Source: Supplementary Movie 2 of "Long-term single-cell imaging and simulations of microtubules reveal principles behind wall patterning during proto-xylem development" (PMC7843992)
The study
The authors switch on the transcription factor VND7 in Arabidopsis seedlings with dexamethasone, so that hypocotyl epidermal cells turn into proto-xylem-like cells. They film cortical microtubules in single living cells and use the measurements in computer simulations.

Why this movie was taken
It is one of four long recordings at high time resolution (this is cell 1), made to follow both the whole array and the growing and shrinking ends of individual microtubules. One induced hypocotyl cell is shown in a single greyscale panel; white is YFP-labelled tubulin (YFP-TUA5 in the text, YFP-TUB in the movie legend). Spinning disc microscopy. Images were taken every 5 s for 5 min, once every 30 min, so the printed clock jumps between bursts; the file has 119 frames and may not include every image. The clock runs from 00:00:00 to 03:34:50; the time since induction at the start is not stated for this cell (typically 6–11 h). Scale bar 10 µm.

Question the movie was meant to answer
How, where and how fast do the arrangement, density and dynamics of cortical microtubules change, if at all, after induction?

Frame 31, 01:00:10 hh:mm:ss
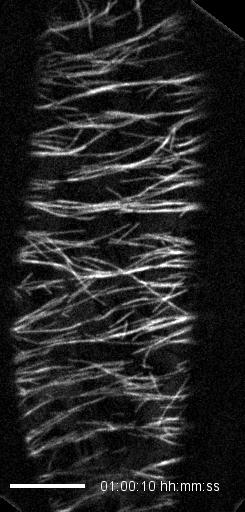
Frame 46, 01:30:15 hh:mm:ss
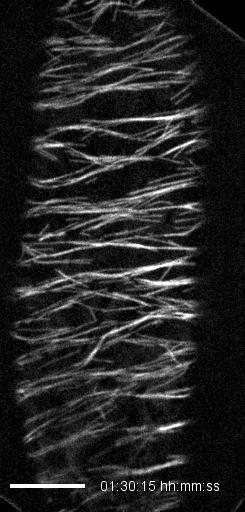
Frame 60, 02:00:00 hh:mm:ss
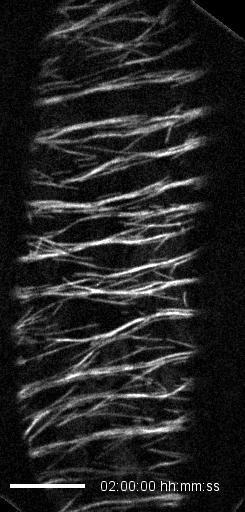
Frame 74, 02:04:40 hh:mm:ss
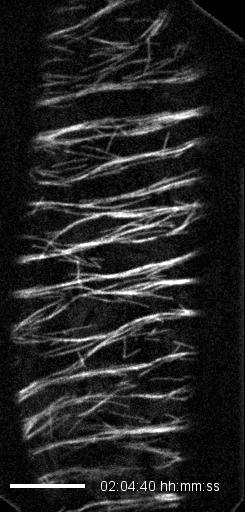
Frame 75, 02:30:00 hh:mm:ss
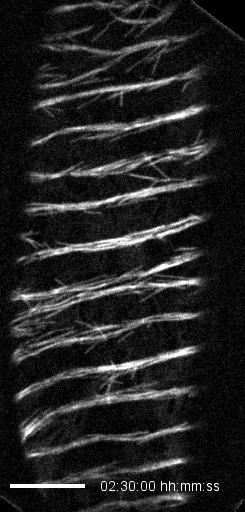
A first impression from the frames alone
Mid-cell bands appear to gain their tilt by rewiring flank sites, a 'phase slip' that leaves the fused pair as its unfinished remnant. Seen: by about 02:00-02:04 the bands above and below already slope, but several mid-cell bundles still run nearly flat from flank to flank. The tight transverse set prominent at 01:00:10 is one. By 02:30:00 the flank where bands end lower keeps most of its sites, but the same low ends now lead to the next site up on the opposite flank, matching the shared tilt. In the fused pair, the flat and the steep connection from neighbouring sites coexist to the end. Inference: flank positions and flank-to-flank connections may be set separately. Conflicting connections would then be solved by exchanging partners, not by rotating or sliding whole bands. The fused pair would be a topological defect at the boundary of this rewiring, not simply two bands that lie too close. The notes describe removal of a surplus bundle but not this change of connectivity. The exchange itself falls in unfilmed time.

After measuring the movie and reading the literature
Some microtubule forks lose one branch
While one plant cell sorted its microtubules into bands, a bundle that had forked to two places on the opposite side kept only one branch, and in a second cell a band joined its neighbour's end and later went back.

The first reader proposed that mid-cell bands gain their slope by exchanging partners between the flanks, leaving the fused pair as an unfinished remnant. The decisive tests come out against this or cannot be run. Of four forks that resolve to one branch, only one goes from flat to steep; three lose a steeper link. The left flank, said to keep its sites, does so no better than shifted controls from 2:00 to 2:30. Partners cannot be traced through the fused pair, the losses fall between bursts, and the back of the cell is unseen.

What is seen is smaller. Mid-cell tilt rises from about 7 degrees before 2:00 to 10.8, 12.2 and 14.3, while regions above and below were already tilted. Drift is too small to cause it. One fork is clear: left 206 leads flat to right 207 and steeply to right 185 at 2:00 (0.84 and 0.85). At 2:30 the flat branch has gone (0.18 and 0.82). Left 206 and right 185 hardly move; right 207 disappears. The steep branch was already there, which meets part of the reader's own refutation test.

Five forks can be counted at 2:00. Four have one link by 3:00, and left 291, in the fused pair, keeps two. The score is weak in a dense network: a quarter of random paths reach 0.71, so only three forks stand out, and two of these lose a branch. One later winner, left 312 to right 261, is below the random median at 2:00. With a wide corridor the lost links are no longer separated.

One of four other movies repeats a partner change. In cell 3 the lower left end goes to its own right site at 1:00, to its neighbour's at 2:00 (0.92 against 0.30), and is back by 3:30 (0.20 against 1.01). This reversal does not serve a shared tilt. Cells 2 and 4 were judged by eye without a clear case. In Movie 1 a V pair merges.

The source paper reports gradual shifting, merging and unstable gap microtubules and prints both cells' stills without comment in their legends. Supplementary Figs 1f and 7 remained unopened. No paper found describes forks losing a branch or reversible partner change.

Loss of a branch in a clearing gap is the simplest reading for one fork in cell 1, but its cause is untested, and merging of two right-hand sites remains a serious rival. Continuous filming from 1:30 to 2:30 would decide.

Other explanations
(a) Sliding or merging of bands, about 30%. For: the paper reports it; Movie 1 arms at y~195 and ~240 converge to ~218 over frames 250-400; R208 and R232 are followed by one site at ~227. Against: L206-R185 was already present and its ends barely move.
(b) Directed 'phase slip' to a shared tilt, fused pair as defect, about 3%. For: L206 and the lasting fused pair. Against: only 1 of 4 resolved forks goes flat to steep, 3 of 4 lose a steeper link; cell 3 reverses.
(c) Ordinary turnover of a dense network, read as forks by the path score, about 10%. For: null scores in (3) and (6) of the details. Against: the L206 fork is visible in the burst means.
(d) Focus or roll changing what is seen at the flanks, about 2%. All sites would move together, which is not seen; not tested in cell 3.

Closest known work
Nearest: PMC7843992 (opened, the source). Same cells; reports shifting, merging and unstable gap microtubules. Left as new: an end changing partner and returning (1 cell), and a fork losing a branch (1 cell).
PMC11811878 (opened, passages): simulations; array and ROP-pattern angles can mismatch and spiral angles are discrete; no live partner exchange in the passages read.
PMC10901209 (opened, passages): ROP review; proto-xylem bands follow the initial microtubule orientation.
PMC11811860 (opened by keyword): nothing on band rewiring returned.
PMC10095967 (not opened, abstract only): katanin-based reorientation of unbanded arrays.

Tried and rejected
Drift as cause of the tilt. Uniform flat-to-steep rewiring: 1 of 4 resolved forks fits. Left-flank retention as evidence: not above null. Predicting early links from final ones: uninformative at 0:00-1:30. My first report said L256 kept a higher partner; it kept the lower one, and this is corrected. A 14 px corridor does not separate the links. Trachea, tubulin-mutant and stripe searches gave no direct match.

